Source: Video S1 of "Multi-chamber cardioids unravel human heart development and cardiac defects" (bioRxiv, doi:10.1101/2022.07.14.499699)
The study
The authors grow cardioids, self-organising heart organoids made from human pluripotent stem cells, that model different compartments of the embryonic heart (ventricles, atria, outflow tract, atrioventricular canal). They study their development and function, and the effects of mutations and drugs.

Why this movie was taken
It is part of the functional description of single-compartment cardioids. It shows one atrial cardioid at day 9.5 of differentiation. The calcium recordings use a WTC human iPS cell line carrying the calcium sensor GCaMP6f (shown in grey, brighter when calcium rises), imaged live by widefield fluorescence in a 96-well plate at 37°C. Single panel, no labels. The large rounded object in the middle is presumably the cardioid; the small bright spot at the left edge is not identified. Recordings were made at 50-100 frames per second (optimally 50); the exact rate for this movie is not given. Playback is slowed to one-tenth speed, and many frames are repeats. No clock or scale bar is visible.

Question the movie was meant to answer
Where in the cardioid do calcium signals start, and how do they travel across it over the recording?

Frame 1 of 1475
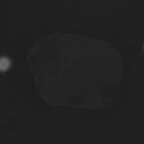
The atrial cardioid is resting between beats, with cytosolic calcium low throughout its cardiomyocytes: GCaMP6f barely lifts the rounded tissue above background, and no region is clearly brighter that could mark a starting site. The sensor's calmodulin domain binds calcium and brightens its fluorescent protein, so a dim cardioid fits diastole, when SERCA has pumped calcium back into the sarcoplasmic reticulum and the sodium-calcium exchanger has expelled the rest.

In cardiomyocytes generally, an action potential opens L-type calcium channels, and the entering calcium triggers further release through ryanodine receptors, driving contraction. In immature cells like these, entry across the membrane probably supplies a larger share than in adult heart. Gap junctions pass the depolarisation from cell to cell, so the calcium rise should follow the electrical wave. Human stem-cell-derived atrial cells often fire spontaneously, through pacemaker current and calcium cycling, and the fastest group would set the rhythm for the rest.

The recording therefore tests whether one site leads, whether that site is stable, and whether conduction reaches the whole tissue. The bright body beyond the cardioid's edge is separate and unidentified, possibly detached or dying cells with high calcium, so I would not treat it as a pacemaker.

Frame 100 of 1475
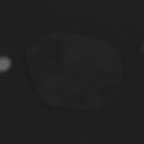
The cardioid stays between beats, and its faint GCaMP6f signal sinks slightly further: the tissue, just distinguishable from its surroundings at first, fades gradually until it nearly merges with them. No region brightens and no front crosses the tissue, so no starting site can be named yet. Most of this fade is shared by the empty background, and the separate body dims slightly too, so bleaching or falling illumination explains the larger part. A small remainder is confined to the cardioid; it fits the tail of an earlier calcium transient, with SERCA and the sodium-calcium exchanger clearing the last cytosolic calcium and the sensor releasing its own. If so, frame 1 caught late recovery rather than fully settled diastole.

Meanwhile the cells that will lead the next beat are probably depolarising slowly through pacemaker current and sodium-calcium exchange, which this sensor would barely register before threshold. The separate body only fades, without pulsing, which gives no sign that it paces the cardioid.

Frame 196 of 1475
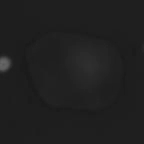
The cardioid fires a full beat led by its lower middle, recovers, and now starts the next from a different region. In the first beat GCaMP6f brightens near frame 103 in the lower middle while the upper flank facing the separate body is still near rest; half-rise is reached there about two frames later than in the lower middle, and calcium peaks across the whole tissue near frame 112. Excitation therefore spread upward, probably through gap junctions. Two patches near opposite edges stayed dimmer but rose with their surroundings, so they were not out of phase; they may hold fewer cardiomyocytes, express less GCaMP6f or lie at a different depth. Calcium fell to half by about frame 122 and left a faint tail, compatible with late recovery contributing to the opening frames. SERCA and sodium-calcium exchange probably do this clearing.

About 95 frames after that onset, calcium is rising in one rounded area above and right of centre while the lower middle stays at baseline. The leading site has thus moved between two successive beats. The glow's blurred edges suggest a source below the focal plane, so the true pacemaker position is uncertain. The separate body never pulsed with the beat.

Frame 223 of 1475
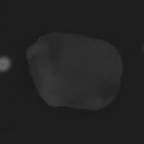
The beat that began in the off-centre region has spread through the whole atrial cardioid and is now in late recovery. Calcium rose nearly everywhere within five movie frames of that first local rise, held a short plateau, then fell steeply about ten frames later, leaving a faint tail. The order of events gives a direction: both flanks facing the separate body reach half-rise about two and a half frames after the off-centre site, and the lower middle, which led the first beat, follows by more than one. The lower of these flanks kept brightening after the leading half had levelled off and is still slightly brighter now. Its transient lasts as long as in the first beat, about 17 frames at half height, so it recovers late mainly because it was activated late. This fits conduction from the off-centre site toward that side, probably through gap junctions.

The same patches stay dim through rise, plateau and decline, as in the first beat; fewer cardiomyocytes, less sensor or greater depth fit. Two regions have now each led one beat, so the pacemaker position is not fixed.

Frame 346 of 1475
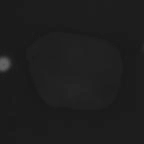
The cardioid completes its second recovery, rests for longer than it did before that beat, and starts a third from the lower middle. Calcium drops to baseline across the whole tissue within about 20 frames, including the late-firing lower flank, so that flank's lag was brief. SERCA and sodium-calcium exchange probably finish this clearing. The tissue then stays quiet for about 100 frames, with no sign of a transient.

GCaMP6f now brightens faintly in the lower middle, several times above the flicker of the preceding frames, while the off-centre area that led the second beat barely changes. The lead has therefore returned to the region that started the first beat.

About 150 frames separate this onset from the second beat's, whereas the first two beats began less than 100 frames apart. The rhythm is uneven, and the early beat is the one that came from the other site. A competing focus, through faster pacemaker depolarisation or triggered calcium release, could have fired before the lower one was ready.

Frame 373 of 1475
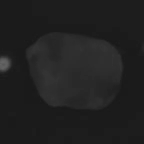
The cardioid fires its third beat from the lower middle and is already in late recovery. The faint glow there was the beat's onset: the lower middle reaches half-rise first, the centre right and lower flank follow within about one frame, and the upper flank facing the separate body lags by two to three. This repeats the first beat's route, so the lower middle can drive the tissue again after the off-centre beat. GCaMP6f goes from near baseline to bright within five frames and peaks near frame 358. Calcium then falls steeply between frames 359 and 369, leaving a dim tail. The fast rise fits channel entry plus store release synchronised by coupled cells, while removal by SERCA and sodium-calcium exchange takes longer.

Recovery is uneven: the centre and lower middle dim ahead of the outer right side and both flanks facing the separate body. Early activation explains part of this, but the transient itself is also about two frames longer in the upper flank and right side than in the lower middle, so local calcium removal or tissue depth probably differs. The dim patches recur in place. Successive beats thus recruit nearly the whole tissue despite uneven timing.

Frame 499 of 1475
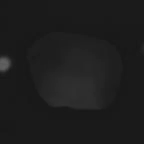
The cardioid finishes its third recovery, rests, and begins a fourth beat led by its lower middle. Calcium returns to baseline by frame 394, probably through SERCA and sodium-calcium exchange, and stays there through frame 478. By frame 499 GCaMP6f is clearly brighter in the lower middle and fades toward the centre, while the upper flank facing the separate body and the opposite edge remain near rest. Excitation is therefore probably spreading upward and outward through gap junctions, although its soft boundary could partly be out-of-focus light from deeper cells.

The first and third beats began in the same region, so the lower middle is a recurring leading site. In the second, off-centre beat the lower flank rose late, whereas part of it is already rising now, as expected for a start close by. The last two onset intervals are both about 150 frames, so the rhythm looks steadier than it did, with the second beat premature, probably from a competing focus.

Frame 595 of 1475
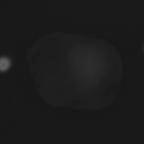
The cardioid completes its fourth beat, rests only briefly, and starts a fifth from a different place. Calcium spreads from the lower middle to nearly the whole tissue by about frame 505, sparing the same dim patches, then falls to a faint tail by frame 531 and returns to baseline before frame 579. By frame 595 GCaMP6f brightens in a rounded, soft-edged area above and right of centre, while the lower middle that led the fourth beat is still at rest.

This is the area that led the second beat, so the off-centre site recurs as well. Again it fires about 100 frames after a lower beat, whereas beats led by the lower middle came after intervals near 150. Two foci may therefore compete, with the off-centre one sometimes firing early, through faster pacemaker depolarisation or spontaneous store release, and resetting the lower one. The diffuse glow could also be a wave surfacing from deeper tissue, so its true origin remains uncertain.

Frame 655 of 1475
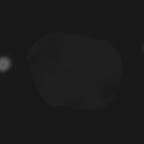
The off-centre beat spreads through the whole atrial cardioid, so that site can recruit the tissue even after the shorter rest. GCaMP6f goes from a local glow to bright nearly everywhere within ten frames, sparing only the usual dim patches. The lower middle reaches half-rise little more than one frame after the off-centre site, and both flanks facing the separate body after about two and a half. This order fits gap-junction conduction away from the off-centre site, with channel entry and store release in each cell.

Calcium then falls first through the centre and the side where the beat began, while the flanks facing the separate body stay brighter at frame 615. This repeats the second beat's pattern. The lower flank's transient is no longer than average, about 17 frames at half height, so its late recovery here reflects late activation; the upper flank's is about a frame and a half longer, so slower removal or greater depth adds to its delay.

The tissue is almost at baseline by frame 635 and stays quiet through frame 655, with no new focus. The off-centre wave passes through the lower focus, as resetting would require, but the timing and origin of the next beat must test that.

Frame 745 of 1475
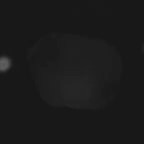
The atrial cardioid rests for about 90 frames and then starts a sixth beat from the lower middle, so the leading site has switched back. Calcium stays at baseline in every region through frame 730. By frame 745 GCaMP6f brightens in the lower middle, while the off-centre area that led the fifth beat is still near rest.

The timing supports resetting. Left undisturbed, the lower focus should have fired again about 150 frames after its fourth beat, near frame 649, yet the recovered tissue stayed quiet then. It fires instead about 150 frames after the off-centre beat began, as the third beat did after the second. The invading action potential probably discharged the lower pacemaker cells, which then restarted their slow depolarisation through pacemaker current and calcium cycling. A single deep source with shifting exit paths remains possible, since the glow is soft-edged, but it would not by itself explain the early beats.

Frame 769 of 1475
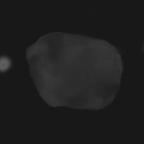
The sixth beat recruits the whole atrial cardioid from its lower-middle start and is already in late recovery. By frame 749 GCaMP6f is bright through the lower, central and right-hand tissue, while the upper flank facing the separate body still lags. That flank fills in by frame 753, leaving only the usual dim patches. This order fits gap-junction conduction upward and outward from the lower focus, reaching the upper flank last.

Calcium peaks around frames 753 to 757, then falls steeply to half by about frame 765, probably as release ends and SERCA and sodium-calcium exchange outpace entry. The centre and lower middle dim first. The lower flank still looks brighter than the centre although it rose early this time, but it starts from one of the highest peaks in the tissue and its transient is of ordinary length. It recovers more than one frame sooner after the leading site than in the fifth beat, matching its earlier activation. The upper flank and right side hold calcium longer in both kinds of beat, so slower removal or greater depth is more likely there. Either focus can evidently drive nearly the whole tissue.

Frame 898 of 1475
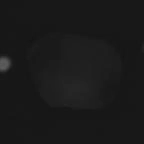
The atrial cardioid clears the sixth beat's calcium, rests, and starts a seventh beat, again from the lower middle. GCaMP6f is near baseline everywhere by frame 791, lower flank included, and no focus appears through frame 877. By frame 898 a soft glow rises in the lower middle, while the off-centre area that led the fifth beat shows no comparable rise.

This onset comes about 150 frames after the sixth, matching the lower focus's usual interval and supporting it as the dominant pacemaker. The rhythm now looks patterned rather than merely uneven: an early off-centre beat, then two lower beats at long intervals. The off-centre beats fell about 400 frames apart, each roughly 100 after a lower beat. That could reflect triggered calcium release or afterdepolarisations coupled to the preceding beat, or a slow independent focus. An off-centre beat near frame 994 would extend the pattern, without separating these explanations.

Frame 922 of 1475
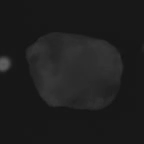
The seventh beat takes the same route as the sixth, so conduction from the lower focus is reproducible. By frame 902 GCaMP6f has risen through the lower, central and right-hand tissue, while the upper flank facing the separate body is still near rest. That flank's rim catches up by frame 906, about two and a half frames behind the lower middle at half-rise, showing real delay there, whereas the patch beside it stays dim throughout. A repeated path fits a stable pacemaker region feeding a fixed gap-junction network.

Calcium holds a plateau through frame 910, eases, then falls steeply between frames 914 and 918 to a tail, probably as release ends and SERCA and sodium-calcium exchange take over. The centre and lower middle again dim before the lower flank and right side, consistent with early activation or faster removal. The cardioid's outline barely moves, so these brightness changes mainly report calcium rather than contraction shifting tissue through focus.

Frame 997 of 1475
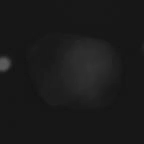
The atrial cardioid clears the seventh beat's calcium, rests briefly and starts an eighth from the off-centre region, about 100 frames after the last onset and close to the predicted time. GCaMP6f returns almost to baseline by frame 935, probably through SERCA and sodium-calcium exchange, and no focus appears through frame 985. By frame 997 a diffuse glow spans the tissue right of centre and reaches weakly toward the lower middle, while both flanks facing the separate body remain near rest.

That downward reach was weaker at frame 595, but the glow is also brighter now, so this frame probably catches the beat a little later along the same route. It fits the wave already heading into the lower focus, which would reset it, although light from one deep source feeding both exit sites could look similar.

The sequence has now recurred at nearly constant spacing, about 400 frames. This fits either an early beat coupled to the preceding lower one or an off-centre focus with its own slow clock.

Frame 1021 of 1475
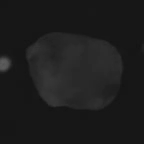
The eighth beat spreads from the off-centre region to nearly the whole atrial cardioid, then enters late recovery, so the shorter rest again leaves the tissue excitable. By frame 1001 GCaMP6f is bright through the central and right-hand tissue, while both flanks facing the separate body lag. By frame 1005 they have caught up, and the lower flank now outshines the centre. This order fits gap-junction conduction away from the off-centre site.

Calcium holds through about frame 1009, eases, then falls steeply between 1013 and 1017, probably as SERCA and sodium-calcium exchange outpace release and entry. The lower flank recovers over one frame later, relative to the leading site, than in the lower-led sixth and seventh beats, and it also rose later by about as much. Recovery order therefore combines the beat's origin with a local transient length that hardly changes between beats: shortest in the lower middle and the edge above the centre, longest in the upper flank and right side.

The transient lasts about 17 frames at half height, as in the seventh beat, so the early timing does not obviously shorten it. If this beat reset the lower focus, that focus should fire near frame 1147.

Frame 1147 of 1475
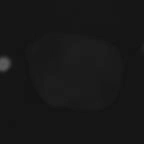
The atrial cardioid clears the eighth beat's calcium and then stays in diastole, with no new beat clearly under way. GCaMP6f falls from its late tail to near baseline by frame 1042, including the lower flank, probably through SERCA and sodium-calcium exchange. It stays there for about 100 frames, so the early beat leaves no visible build-up of resting calcium.

The quiet is informative: at its usual interval after the seventh beat, the lower focus would have fired near frame 1048, yet no transient follows. As after the fifth beat, this fits the off-centre wave having discharged the lower pacemaker cells and restarted their slow depolarisation.

The reset beat is due about now. Slight patches in the lower middle and right of centre are no stronger than compression flicker, so neither focus can be named as leader. The pacemaker cells may be nearing threshold, but this sensor would hardly show it.

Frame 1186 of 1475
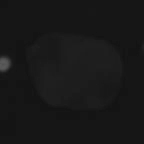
The atrial cardioid fires its ninth beat from the lower middle on the predicted schedule and is almost back in diastole. By frame 1150 GCaMP6f is brightest in the lower middle and fades upward, with the upper flank facing the separate body still near rest; by frame 1153 that flank is lit as well. The onset follows the off-centre beat by about 150 frames, which again fits the lower focus restarting its slow depolarisation after the eighth beat discharged it, and here both the timing and the origin point to that focus.

Calcium rises further by frame 1160, falls steeply by 1167, then fades more slowly to near baseline by 1186, probably as SERCA and sodium-calcium exchange finish clearing it. The centre and lower middle dim before the lower flank and right side, the usual order for a lower beat, which fits their earlier activation plus a longer transient on the right. The same patches stay dim. If the pattern holds, the lower focus should lead again near frame 1300.

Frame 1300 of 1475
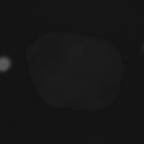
The atrial cardioid clears the last of the ninth beat's calcium and then rests, with no tenth beat visible yet. GCaMP6f fades slightly more by frame 1205, including in the lower flank, and stays at baseline through frame 1300, probably held there by SERCA and sodium-calcium exchange. The faint patch right of centre is present throughout the rest, so I would not read it as a new focus.

The off-centre region does not fire about 100 frames after the ninth beat, just as it stayed quiet after the third and sixth. An early beat therefore follows only every second lower beat, which argues against simple triggering by each one. Calcium loading might have to build over two beats, or a slow focus might be partly shielded from invading waves.

The lower focus is not clearly late: earlier lower-to-lower intervals were nearer 153 frames, so its beat is due about now.

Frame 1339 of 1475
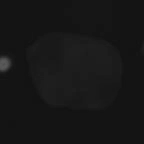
The atrial cardioid fires its tenth beat on time from the lower middle and is almost back in diastole. At frame 1303 GCaMP6f is brightest in the lower middle and fades toward the upper flank facing the separate body, which is still dark; by frame 1307 nearly the whole tissue is bright. The onset comes just over 150 frames after the ninth, so the lower focus was not late, and the origin agrees with the timing.

Calcium peaks near frame 1313, eases first in the centre by 1319, drops steeply by 1326 and leaves a faint tail. The rise takes roughly half as long as the fall, about 7 against 16 frames, as expected if synchronised channel entry and store release are quicker than clearance by SERCA and sodium-calcium exchange. The same patches stay dim.

This is the second long-interval beat since the last early one, so the pattern predicts an off-centre beat near frame 1400.

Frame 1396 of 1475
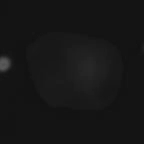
The off-centre region starts the eleventh beat of the atrial cardioid, a little under 100 frames after the tenth and close to the predicted frame 1400. The tenth beat's tail clears by about frame 1358, probably through SERCA and sodium-calcium exchange, and GCaMP6f stays at baseline through frame 1387. By frame 1396 a rounded glow lies right of centre and fades weakly downward, while the flanks facing the separate body and the lower rim remain at rest. The soft edges still allow a source deeper in the tissue.

A slow off-centre focus with a period near 400 frames, shielded from incoming waves, could explain the whole pattern: if each of its beats resets the lower pacemaker, two lower beats fit before it fires again. The nearly constant interval after the preceding lower beat then need not mean triggering. Triggering that needs calcium to build over two lower beats would give much the same sequence, so four off-centre onsets cannot separate them.

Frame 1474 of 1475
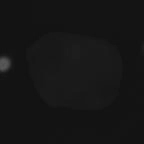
The off-centre beat recruits nearly the whole atrial cardioid, which then returns to diastole and stays there as the recording ends. GCaMP6f is high across the tissue by frame 1409, with the lower flank facing the separate body brighter than the centre and the usual patches dim. Only a tail remains by frame 1422, lingering faintly in that flank at 1435 before reaching baseline, probably through SERCA and sodium-calcium exchange.

The lower focus, due near frame 1457 after the tenth beat, stays silent through 1474. This again fits the off-centre wave resetting it: that wave brings the lower middle to half-rise only about one frame after the off-centre site. The reset beat would fall near frame 1550, beyond the recording.

Overall, calcium starts at two sites, a lower-middle one that leads seven of the eleven beats and an off-centre one that leads four and fires early. From either, it reaches nearly all the tissue, probably through gap junctions. The upper flank facing the separate body is late in both kinds of beat, the lower flank mainly in off-centre ones. A single deep source with two exits remains possible.

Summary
The atrial cardioid behaves as an electrically coupled, spontaneously active tissue; atrial cardioids are among the more automatic subtypes (PMC11035500). GCaMP6f reports eleven beats, starting near frames 102, 196, 346, 499, 595, 745, 898, 997, 1149, 1302 and 1396. In each, calcium rises across nearly all the tissue in about 7 frames (10 to 90%), falls in about 16 and leaves a faint tail before diastole. Cardiomyocytes generally raise calcium through L-type channels and ryanodine receptors and clear it with SERCA and sodium-calcium exchange; gap junctions probably carry the excitation here.

Intervals repeat as roughly 95-98, 150 and 153 frames. The short ones precede off-centre beats, and the next, lower beat follows about 150 frames later, as if the lower pacemaker had been reset.

The repeating rhythm is not looped footage: matching lower beats recur after 396, 400 and 404 frames while the off-centre ones stay near 400, and the background and separate body darken throughout, probably through photobleaching. Real-time rates cannot be given without a clock.

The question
Largely answered: calcium starts at two sites. The lower middle leads seven beats (frames 103, 346, 499, 745, 898, 1150 and 1303) and an area above and right of centre leads four (196, 595, 997 and 1396). Order of half-rise is very similar among beats of one kind and differs between kinds. From the lower site, calcium spreads upward and outward, reaching the upper flank facing the separate body about 2 to 2.5 frames later. From the off-centre site, the lower middle follows in about one frame and both flanks facing that body in about 2.5. These delays are no longer than the three-frame spacing at which beats were compared, so the order rests on interpolated timing and conduction speed stays unresolved. Widefield blur cannot exclude one deep source with two exits.

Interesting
1. Off-centre beats recur about every 400 frames, each 95-98 after a lower beat, and only after every second one. A slow focus shielded from invading waves, or calcium loading over two beats, could explain this. In patients, such a protected focus typically shows variable coupling to the preceding beat (PMC12666964); here its resetting of the lower pacemaker could make coupling nearly constant. I am confident of the pattern, not the mechanism. Longer fast voltage and calcium imaging, pacing, local ablation, and separate block of pacemaker current or ryanodine receptors would help.

2. Recovery combines activation order with a stable local transient length. The lower flank's transient is ordinary (about 17 frames at half height), and it recovers latest when activated late, in off-centre beats. The upper flank and right side hold calcium about two frames longer than the lower middle in lower-led beats. Slower removal or deeper tissue could cause this; moderate confidence. Optical sectioning and partial SERCA inhibition could test it.

3. The same patches stay dim in every beat while rising in step with their neighbours, so they are not out of phase. They may contain fewer cardiomyocytes, express less sensor, lie deeper, or partly show scattered light. Staining the same cardioid for cardiac troponin T, GCaMP and connexins, with depth imaging, could separate these and show whether the patches are conduction barriers.

